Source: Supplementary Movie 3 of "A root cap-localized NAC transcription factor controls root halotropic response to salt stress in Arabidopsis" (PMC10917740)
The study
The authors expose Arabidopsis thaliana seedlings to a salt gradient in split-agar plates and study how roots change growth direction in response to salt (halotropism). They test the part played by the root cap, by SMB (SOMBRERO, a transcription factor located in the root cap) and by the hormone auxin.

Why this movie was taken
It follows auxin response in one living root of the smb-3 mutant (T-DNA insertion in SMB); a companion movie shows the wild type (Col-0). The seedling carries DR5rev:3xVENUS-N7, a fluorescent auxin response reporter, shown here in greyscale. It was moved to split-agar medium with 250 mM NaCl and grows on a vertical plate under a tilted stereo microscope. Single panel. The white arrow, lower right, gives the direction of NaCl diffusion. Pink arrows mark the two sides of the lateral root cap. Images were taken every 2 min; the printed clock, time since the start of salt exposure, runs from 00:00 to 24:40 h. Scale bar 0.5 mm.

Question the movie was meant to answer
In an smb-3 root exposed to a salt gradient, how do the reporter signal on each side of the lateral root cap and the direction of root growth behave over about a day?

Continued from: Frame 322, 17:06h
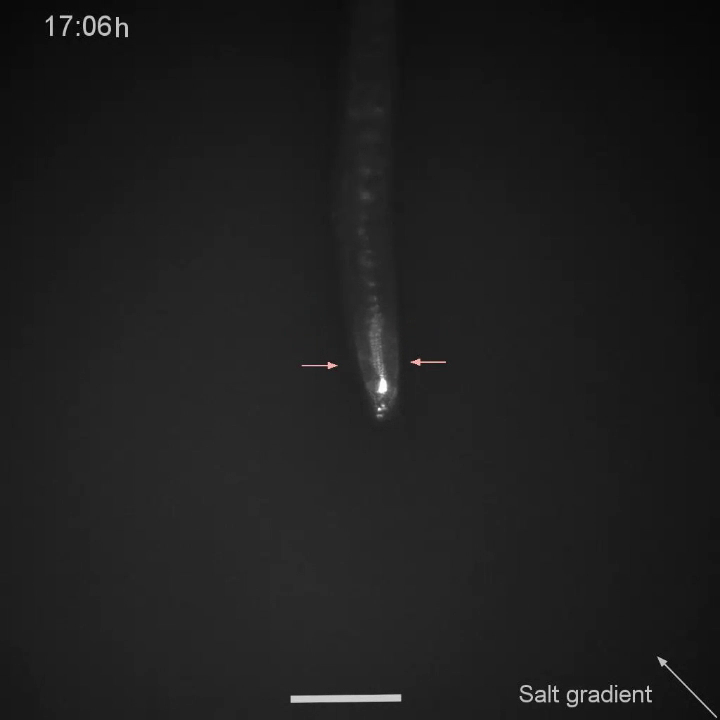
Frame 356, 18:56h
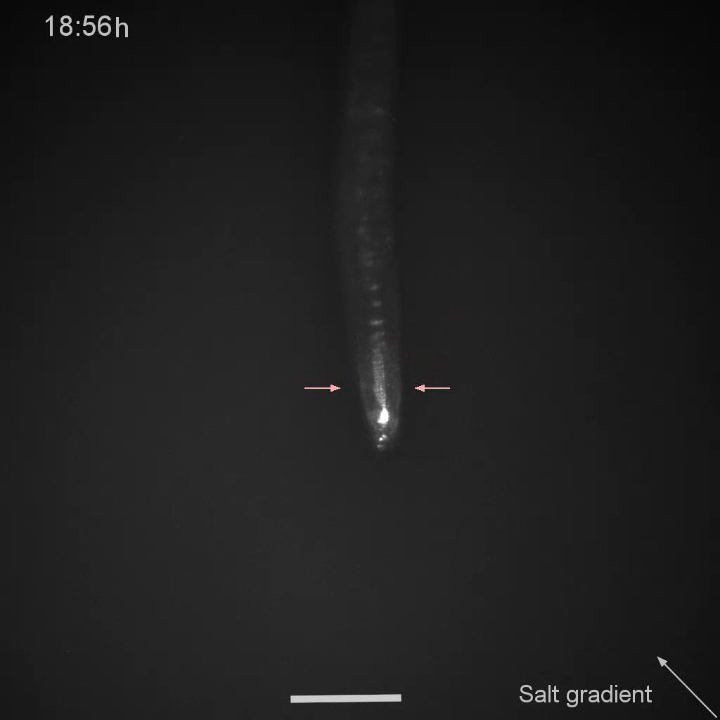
The root has largely stopped drifting salt-ward and is again growing close to gravity. Its apex and DR5 maximum descend about 135 µm with a sideways shift of only about 5 µm, and the young stele behind them stands slightly more upright. The flanks are therefore probably elongating nearly equally again. Gravitropic correction or the end of a slow swing would both fit, and the convex far-flank curve remains in the older tissue behind.

Elongation stays even at about 75 µm/h, so salt has not caused progressive slowing. Stele tiers about 0.5–0.6 mm from the tip spread apart while the uppermost of them hardly moves, placing most expansion tipward of about 0.6 mm.

Stele spots nearly 1 mm from the tip dim between 18:00 and 18:20 while younger tiers sharpen; a focus change is likelier than sudden loss of auxin response. The maximum and distal cap stay labelled, and the lateral cap flanks remain faint without a sustained bias, matching this return to straight growth.

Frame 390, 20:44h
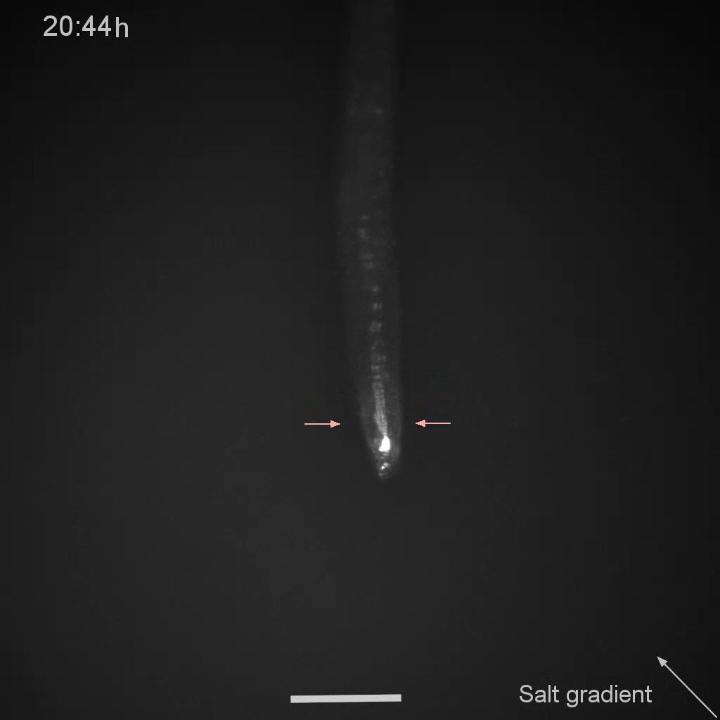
The root keeps growing close to gravity, with no halotropic turn by nearly 21 h. Its apex and DR5 maximum descend about 125 µm in 108 minutes with only about 5 µm of salt-ward shift, so both flanks are elongating almost equally. The older curve remains fixed in tissue that no longer grows. Elongation averages about 70 µm/h, against 95–100 µm/h in the early hours. Mild cumulative salt or osmotic restraint is plausible, though ageing or imaging stress could also contribute.

Stele cells leaving the meristem are expanding: just behind the young strands, signal that was nearly continuous has opened into separate tiers. The labelled spot about 0.57 mm from the tip at the start advances only 15–20 µm and the next one shootward is nearly stationary, so most extension still arises tipward of this point.

The maximum and distal cap remain labelled, while faint signal on both cap flanks shows no sustained bias. Auxin response and growth direction thus remain similarly balanced, without identifying which limits the salt response.

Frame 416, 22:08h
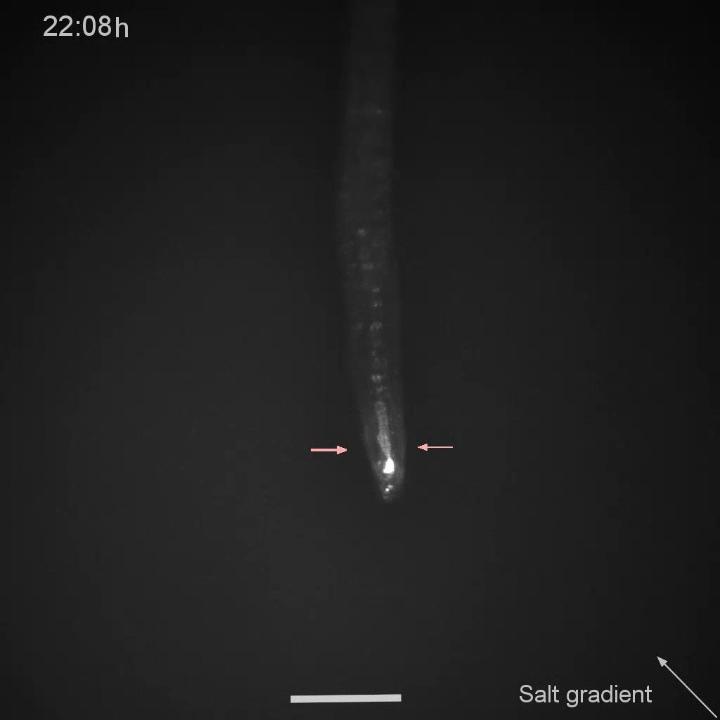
The root is again growing slightly toward the salt, so the near-vertical growth since 18:56 was a pause in the lean and not a lasting gravitropic correction. Over 84 minutes, the apex and DR5 maximum descend about 100 µm and drift 15–20 µm salt-ward, roughly 10° off vertical. The far flank is probably elongating marginally faster. A slow swing or weak gravitropic correction fits better than attraction to salt, which one root cannot show.

Elongation stays even at about 70 µm/h, so the late slowing has not deepened. A stele spot about 0.67 mm from the tip stays fixed while the tiers just behind the young strands move tens of micrometres tipward. These tiers are carried by rapid expansion between them and that spot, near the shootward end of the growth zone.

The auxin maximum and distal cap stay labelled, and both lateral cap flanks remain faint, without a bias matching the lean. At 22 h, this smb-3 root has still not turned away from salt.

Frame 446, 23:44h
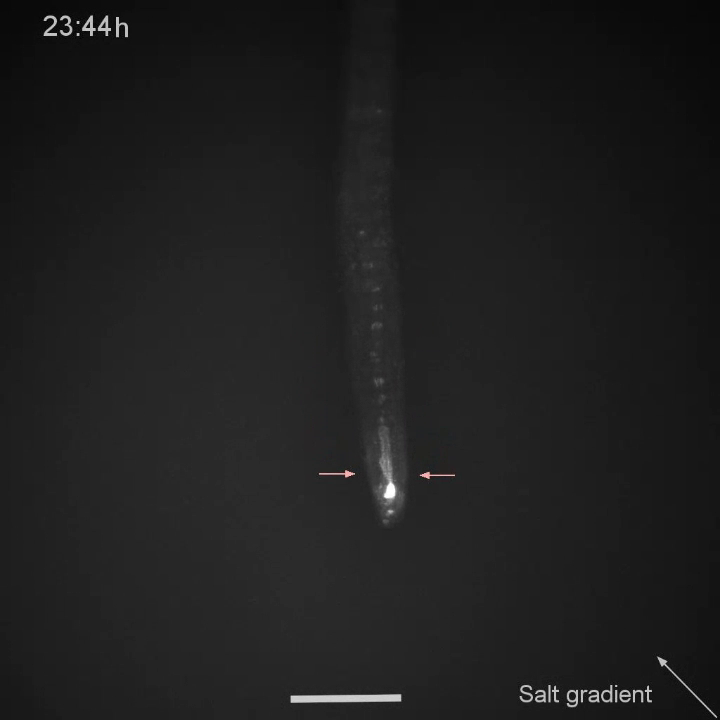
The root returns to growing almost along gravity, so the salt-ward drift seen at 22:08 did not persist. Over 96 minutes, its apex and DR5 maximum descend about 110 µm with only about 5 µm of sideways shift. Alternating drift and near-vertical growth favour small, irregular swings with imperfect gravitropic correction over a directed salt response. Elongation holds at about 70 µm/h.

Cells continue to pass through the growth zone as the tip leaves them behind. The tier that began about 0.55 mm from the tip now advances only about 15 µm, and the next one tipward about 30 µm, whereas the top of the young strands moves roughly 80–90 µm. The tiers carried rapidly before 22:08 are therefore slowing, and new tiers separate just behind the strands, where expansion is now strong.

The maximum stays labelled, but one of the bright distal cap nuclei fades by about 23:00, leaving a single strong one. This may be cap cells dying or losing auxin response, although reporter bleaching cannot be excluded. Neither lateral cap flank gains a sustained bias. Near 24 h, this smb-3 root still shows neither resolvable auxin asymmetry nor avoidance of salt.

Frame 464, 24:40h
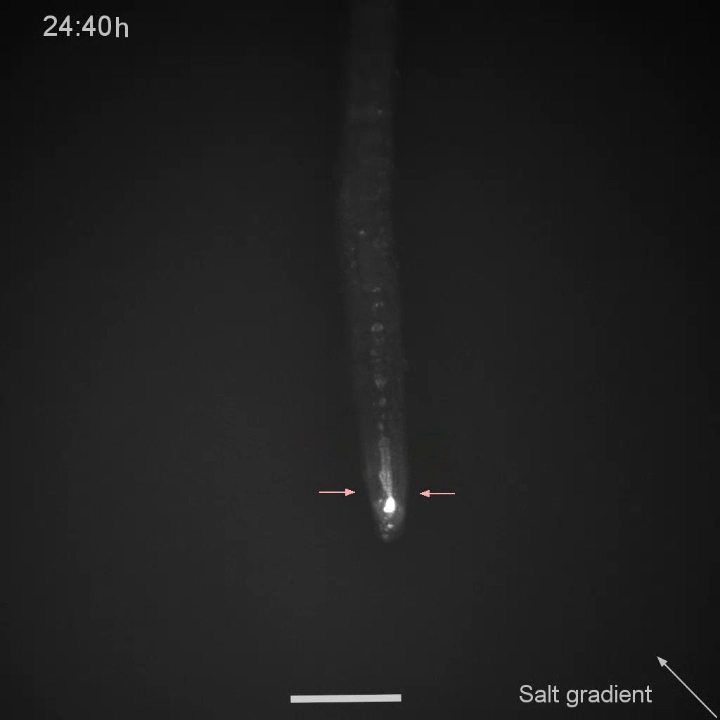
The root ends the day still growing along gravity. Its apex and DR5 maximum descend about 65 µm in 56 minutes with no measurable sideways shift, so both flanks are elongating nearly equally. Elongation remains near 70 µm/h, indicating that late slowing has not progressed.

Stele cells keep leaving the growth zone: the tier about 0.65 mm from the tip is now essentially still, those at roughly 0.58 and 0.51 mm advance about 20 µm, and the one at 0.47 mm about 30 µm. Most displacement therefore comes from tissue tipward of these tiers, whose own expansion is nearly over.

The maximum and young stele stay labelled, without a sustained flank bias, while the distal cap keeps one bright nucleus. Over a day, this smb-3 root kept its tip auxin maximum and growth but showed neither halotropic turning nor a resolvable auxin asymmetry. This fits a role for SMB-dependent cap function in redirecting auxin, but testing that needs the wild-type comparison, replicates and confirmed salt exposure.

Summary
An Arabidopsis root steers through unequal elongation of its flanks. Auxin collects behind the apex and returns shootward through the lateral root cap and epidermis, where high levels restrain expansion; in other work on halotropism, auxin shifts to the side away from salt (PMC5047658).

This smb-3 root kept growing mainly along gravity, advancing about 2 mm in 24:40 h. After a slow first hour it averaged about 95 µm/h up to 08:32, then nearly 90 until 12:00, 78 until 18:56 and 70 µm/h thereafter. Most displacement arose from expansion within roughly the apical 0.6–0.7 mm, as cells left the meristem, separated into tiers and stopped. The apex drifted about 40 µm away from salt by 08:00. Between 08:00 and 11:00 it moved back by about 25 µm, but old, non-growing stele moved with it, so that was a shift of the whole root and not steering. From 11:00 growth carried the tip about 100 µm toward the salt, with near-vertical pauses around 18:56 and at the end, and left a gentle curve, convex on the far flank. The DR5 maximum travelled with the apex throughout and the lateral cap flanks stayed dim and similar, while the distal cap lost several bright nuclei after about 12 h.

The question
Neither flank of the smb-3 lateral root cap gained a sustained reporter advantage, and the root did not turn away from salt. Far-flank signal stayed within about 0.9–1.3 times the salt-flank signal. One far-flank nucleus brightened from about 10:40, peaked near 12:15–13:20 and had faded by 15:00, without a turn away. In the companion wild-type root, the same measure ran at about 1.3–1.8 from about 06:00, and that root had bent some 25° away by 06:36 and 55° by 12:44. In the paper's whole-seedling movie, three Col-0 roots turn strongly, while three smb-3 roots lean away by roughly 0–25° at 24 h, so the response looks weakened in the mutant but not always absent. The slight salt-ward drift here is too small to call attraction. The answer is good for direction and partial for auxin: flanks are faint, focus changes, VENUS is slow, and the root grows into a brighter part of the field, so only side-to-side comparison is safe. These comparisons fit a need for SMB but leave local salt unmeasured, and reporter replicates are needed.

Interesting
First, after 11:00 the root leans toward the salt by up to about 10°, in irregular steps, without a DR5 bias that explains it. This could be circumnutation or weak gravitropic correction in the mutant. I am confident of the path, unsure of the cause. Salt-free smb-3 controls and a faster auxin sensor such as R2D2 would test it.

Second, elongation falls by about a quarter, gradually from about 09:00, while the tip auxin maximum persists. The wild-type root in the companion movie slows even more, from about 220 µm/h at 3–7 h to 110 µm/h at the end, so the slowing need not come from loss of SMB. Cumulative salt or osmotic stress, ageing or illumination could explain it. Iso-osmotic and mock plates, with cell-length and division measurements, would separate these.

Third, labelled distal cap nuclei fall from about eight at 09:50 to two or three by the end. One vanishes around 12:25 and stays absent after refocusing. Cells could be dying, being shed or losing auxin response, or the reporter could be bleaching. SMB normally times the death of lateral cap cells, and smb-3 cells die late (PMC11556792), so a viability dye or a cap cell death marker in both genotypes would be informative. The loss is fairly certain, its cause is not.

